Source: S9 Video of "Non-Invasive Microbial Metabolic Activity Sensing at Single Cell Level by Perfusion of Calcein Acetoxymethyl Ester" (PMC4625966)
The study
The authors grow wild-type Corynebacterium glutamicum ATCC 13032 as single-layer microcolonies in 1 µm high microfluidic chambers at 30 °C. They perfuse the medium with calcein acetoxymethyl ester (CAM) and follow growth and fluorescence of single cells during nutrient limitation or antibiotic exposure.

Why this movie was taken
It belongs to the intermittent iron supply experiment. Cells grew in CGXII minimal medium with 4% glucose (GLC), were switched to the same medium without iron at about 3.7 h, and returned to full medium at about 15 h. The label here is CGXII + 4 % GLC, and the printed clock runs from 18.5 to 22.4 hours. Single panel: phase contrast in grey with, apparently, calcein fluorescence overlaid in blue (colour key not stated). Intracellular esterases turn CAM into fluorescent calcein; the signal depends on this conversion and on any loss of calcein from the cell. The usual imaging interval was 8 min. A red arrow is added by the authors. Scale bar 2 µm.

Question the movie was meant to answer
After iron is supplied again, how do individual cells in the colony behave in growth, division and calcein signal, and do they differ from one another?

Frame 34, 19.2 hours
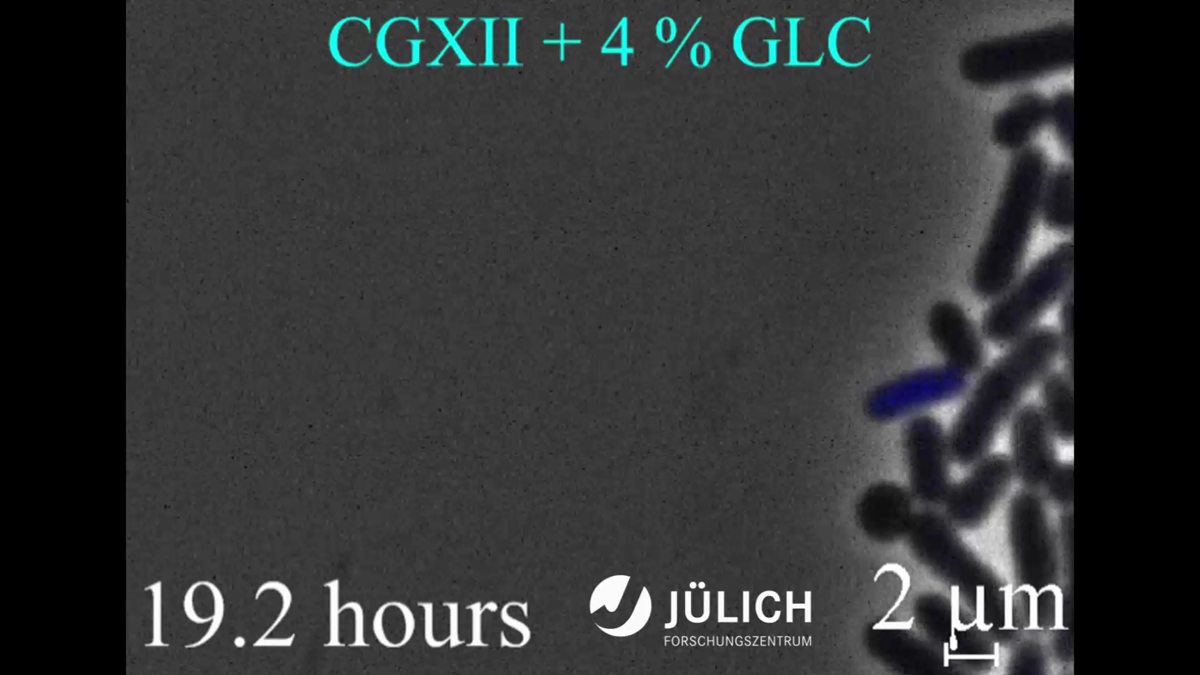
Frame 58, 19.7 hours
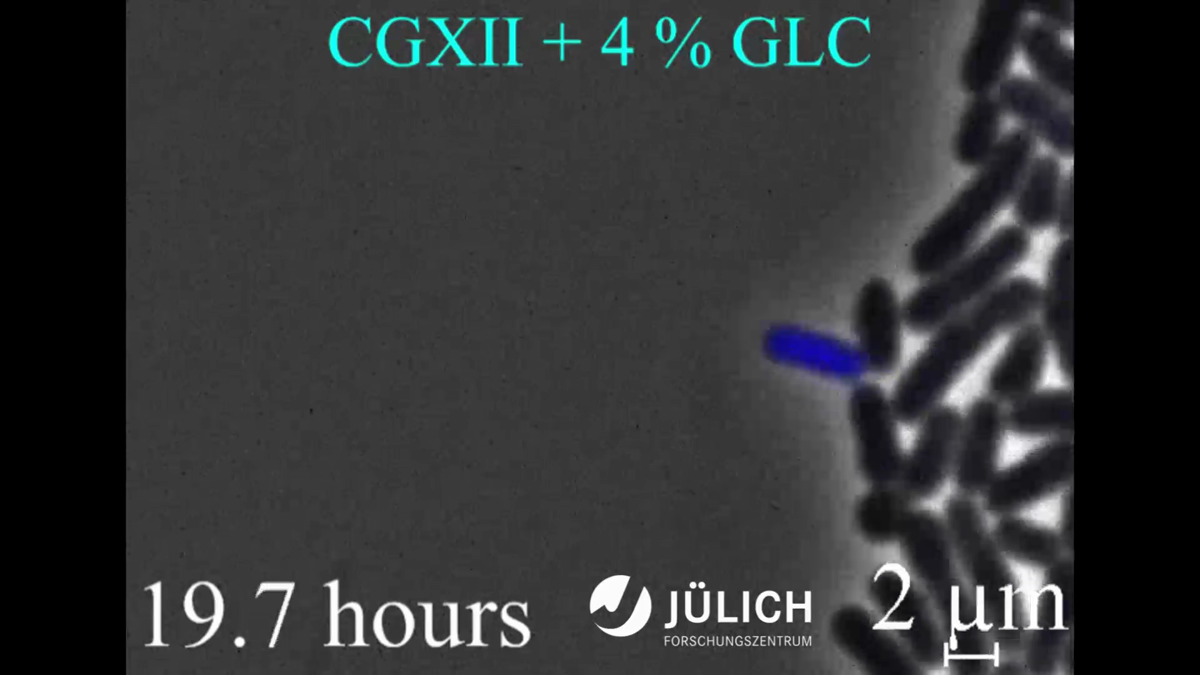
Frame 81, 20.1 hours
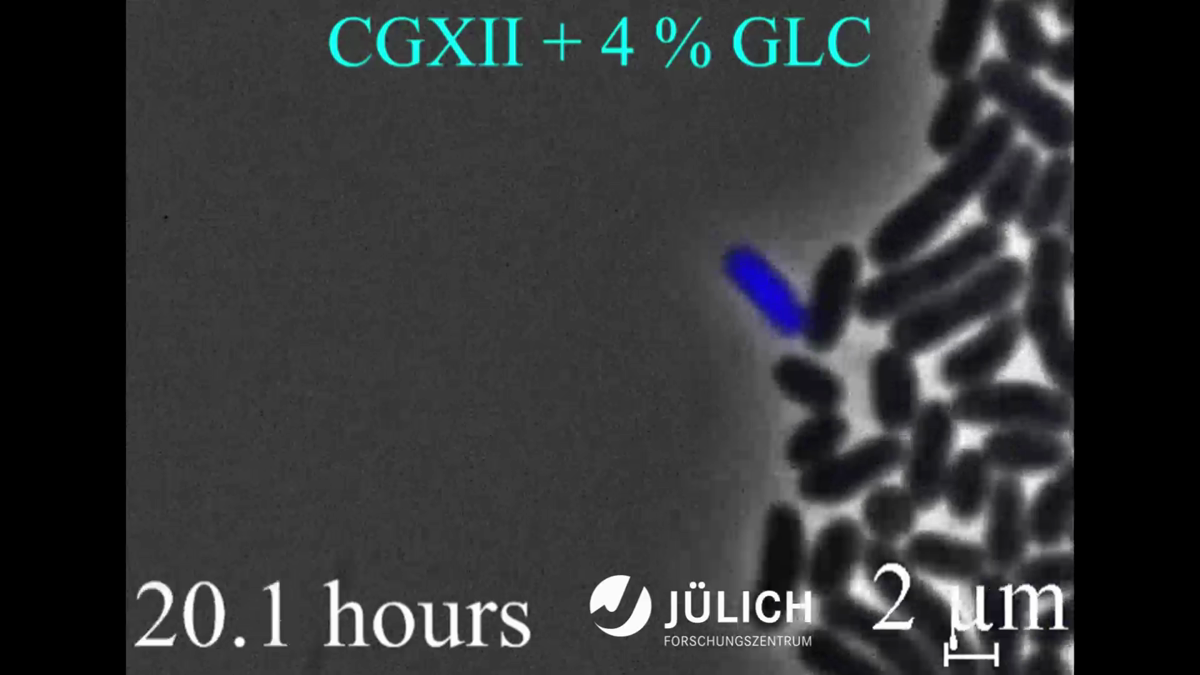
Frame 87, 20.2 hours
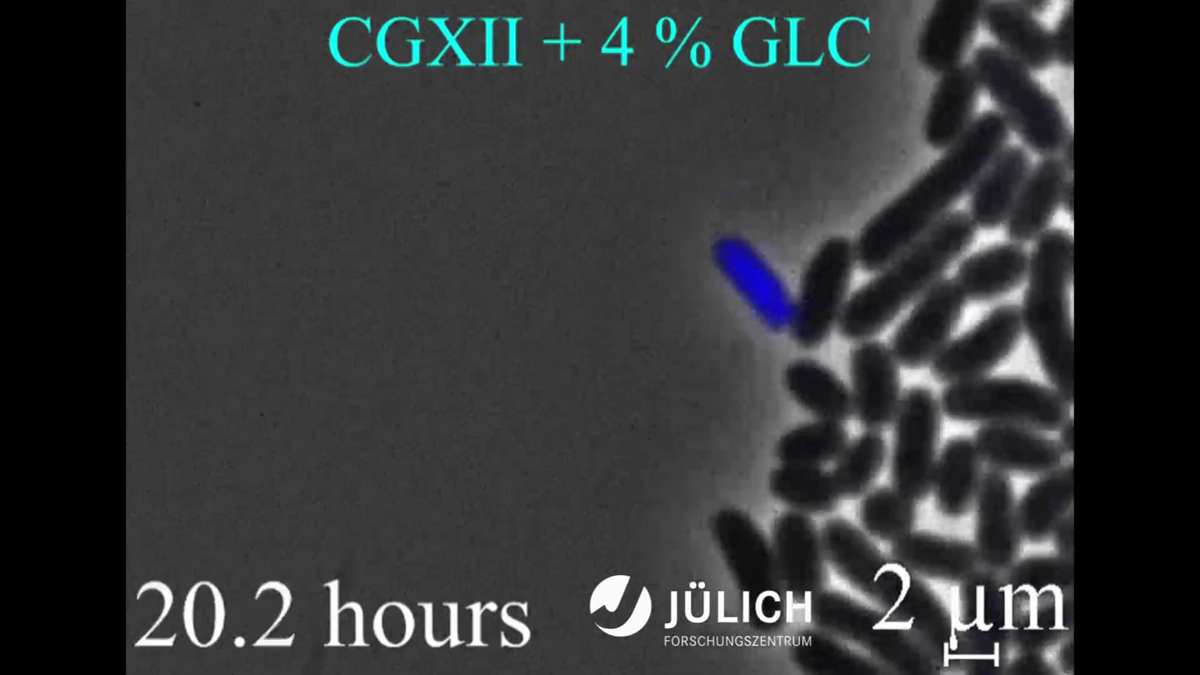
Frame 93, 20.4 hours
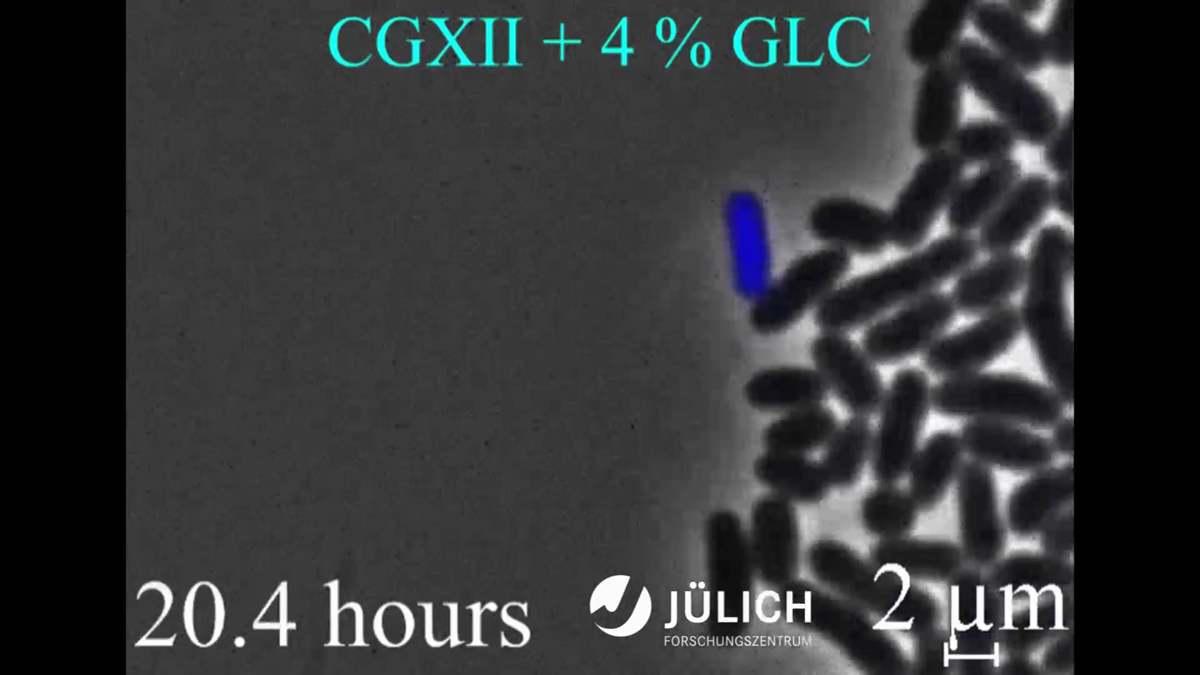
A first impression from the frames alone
The larger sister arrests just below division size, while the smaller one founds a dividing lineage. Seen: the pair is born unequal, about 4 and 2.8 µm. The smaller sister divides at about 4.5 µm at 20.5 h, and its inner daughter divides again by 22.0 h. The larger one starts near its sister's division length yet stays near 4.2 µm and undivided for 3.8 h. Under most size-control schemes the larger daughter should divide first. Inference: the unequal cut may have partitioned more than volume, such as damage, old pole material or a mis-segregated or severed chromosome. Iron return could also cause Fenton damage, and this strain carries inducible prophage, so damage-triggered arrest is possible. The absence of filamentation argues against a simple SOS division block.

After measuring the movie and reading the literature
Bigger daughter bacterium stops growing; smaller one multiplies
In one pair of sister bacteria followed after iron was returned, the longer sister did not measurably grow or divide for 3.8 hours but glowed brightly, while the shorter one grew, divided and had two daughters that both divided again.

First, what could not be tested: no DNA label, SOS or prophage reporter exists, and only one sister pair (1 of 1) is available, so the cause is open.

The observation holds. The mother, 6.1 µm at 18.5 h, snaps at 18.6 h into daughters of 3.9 and 2.6 µm. The longer stays at 3.9 to about 4.2 µm in clean phase outlines until 22.4 h. Its half-maximum blue length is mostly 3.6-3.7 µm, with a drift of up to about 6% and a late rise in area that accompanies brightness, so tiny growth is not excluded. The smaller sister grows to about 4 µm, divides near 20.4 h, and 2 of 2 of her daughters divide by 22.0 h; the reader noted one.

The framing needs correcting. The cell did not climb to a threshold and stop; it gained little or nothing from birth. Divisions in this lineage occurred at about 3.6 to 6.1 µm, so no fixed division size is visible, although 4 µm is long for this colony (0-11% of objects longer). The unequal cut is ordinary: 3 of 3 later divisions in the sister's lineage had long fractions of about 0.54-0.61, and variable septa and near-adder control are published. What stands out is that growth as well as division failed in one sister, at once, while calcein signal rose.

The whole-colony movie S7 allows a pole trace by eye. The mother was born at about 8.6 h without iron and did not divide for about 10 h. Her old pole went to the arrested daughter, her new pole to the fertile one; the old pole traces to about 3.1 h. This agrees with inherited damage, but has a one-in-two chance.

No independent repeat was found in the 5 other movies. S7 shows the same cell only; viewed frames of S6 and S10 show none. Carbon-starved S12 has many bright arrested cells, mostly small by eye, so large size is not a general requirement, at least under carbon starvation.

The authors report the cell in S9's title, Fig 8B and Fig 8E as non-growing but metabolically active; I did not open the Fig 7 image. I found no sister comparison, lengths or pole history. Nearest other work: iron return after starvation induces SOS and prophage CGP3 in a minority of this strain. That is a plausible trigger, but SOS cells are typically elongated and this one is not. A cut chromosome is possible, although unstressed wild type had none. What is left as new is a single-pair detail of a published event.

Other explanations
(1) Old-pole damage. For: by eye in S7 the mother was born by a snap at about 8.6 h with her new pole at the upper hinge, did not divide for about 10 h, and the arrested daughter took her lower, OLD pole; that pole traces to about 3.1 h. Against: 1 of 1, a one-in-two chance; that pole is not the oldest in the colony; no other old-pole cell was scored. About 15% as causal. (2) Guillotined or missing chromosome. For: immediate arrest; existing esterase could keep calcein forming. Against: wild type had 0% anucleate cells (n at least 650) and 0% polar divisions (n at least 300) without iron stress; ordinary cut; fertile sister. About 15%. (3) Larger-first size rule. Under near-adder it needs an added length like its sisters, about 1.5-2 µm; that did not come. The failure is of growth as well as division. (4) Edge or pillar effect: adjacent edge relatives grow; <5%. (5) Dye or light toxicity: shared by all cells; bright calcein may be a consequence; about 5%. (6) Display artefact: phase outline independent of blue; rejected for length. The rivals overlap and need not sum to one.

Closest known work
PMC4625966 (source, opened): same cell, arrest and bright signal; left over is only the sister's smaller size and fertility, and the pole trace. PMC6173762 (opened), the nearest other work: same strain and CGXII, iron starved then restored; SOS and prophage CGP3 induced in a subpopulation (1.28% of wild type), Fenton damage proposed; differs in reporters and flow cytometry, no calcein, no sister fate. PMC3566199 (opened at passages): septum position varies; par mutants cut nucleoids and give DNA-free cells, wild type 0%; no iron. PMC8594916 (opened at passages): variable daughter sizes, near-adder; normal growth, no arrest. PMC3895001 (opening only) and PMC10793411 (not opened) are leads.

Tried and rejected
Fixed blue threshold for length: rejected, follows brightness. First overlay was centred on text and was redone. Was 60:40 abnormal? No, 3 of 3 later lineage divisions had about 0.54-0.61. Was 4 µm an ordinary undivided length? Only 0-11% of objects exceed it, which goes against dismissing the reader's size point. Sought further bright arrested cells in S6, S7 and S10: none in viewed frames; dark arrested cells cannot be excluded, as not every cell was tracked. The length method detects growth in the sister and both daughters, so the near-flat result is meaningful.

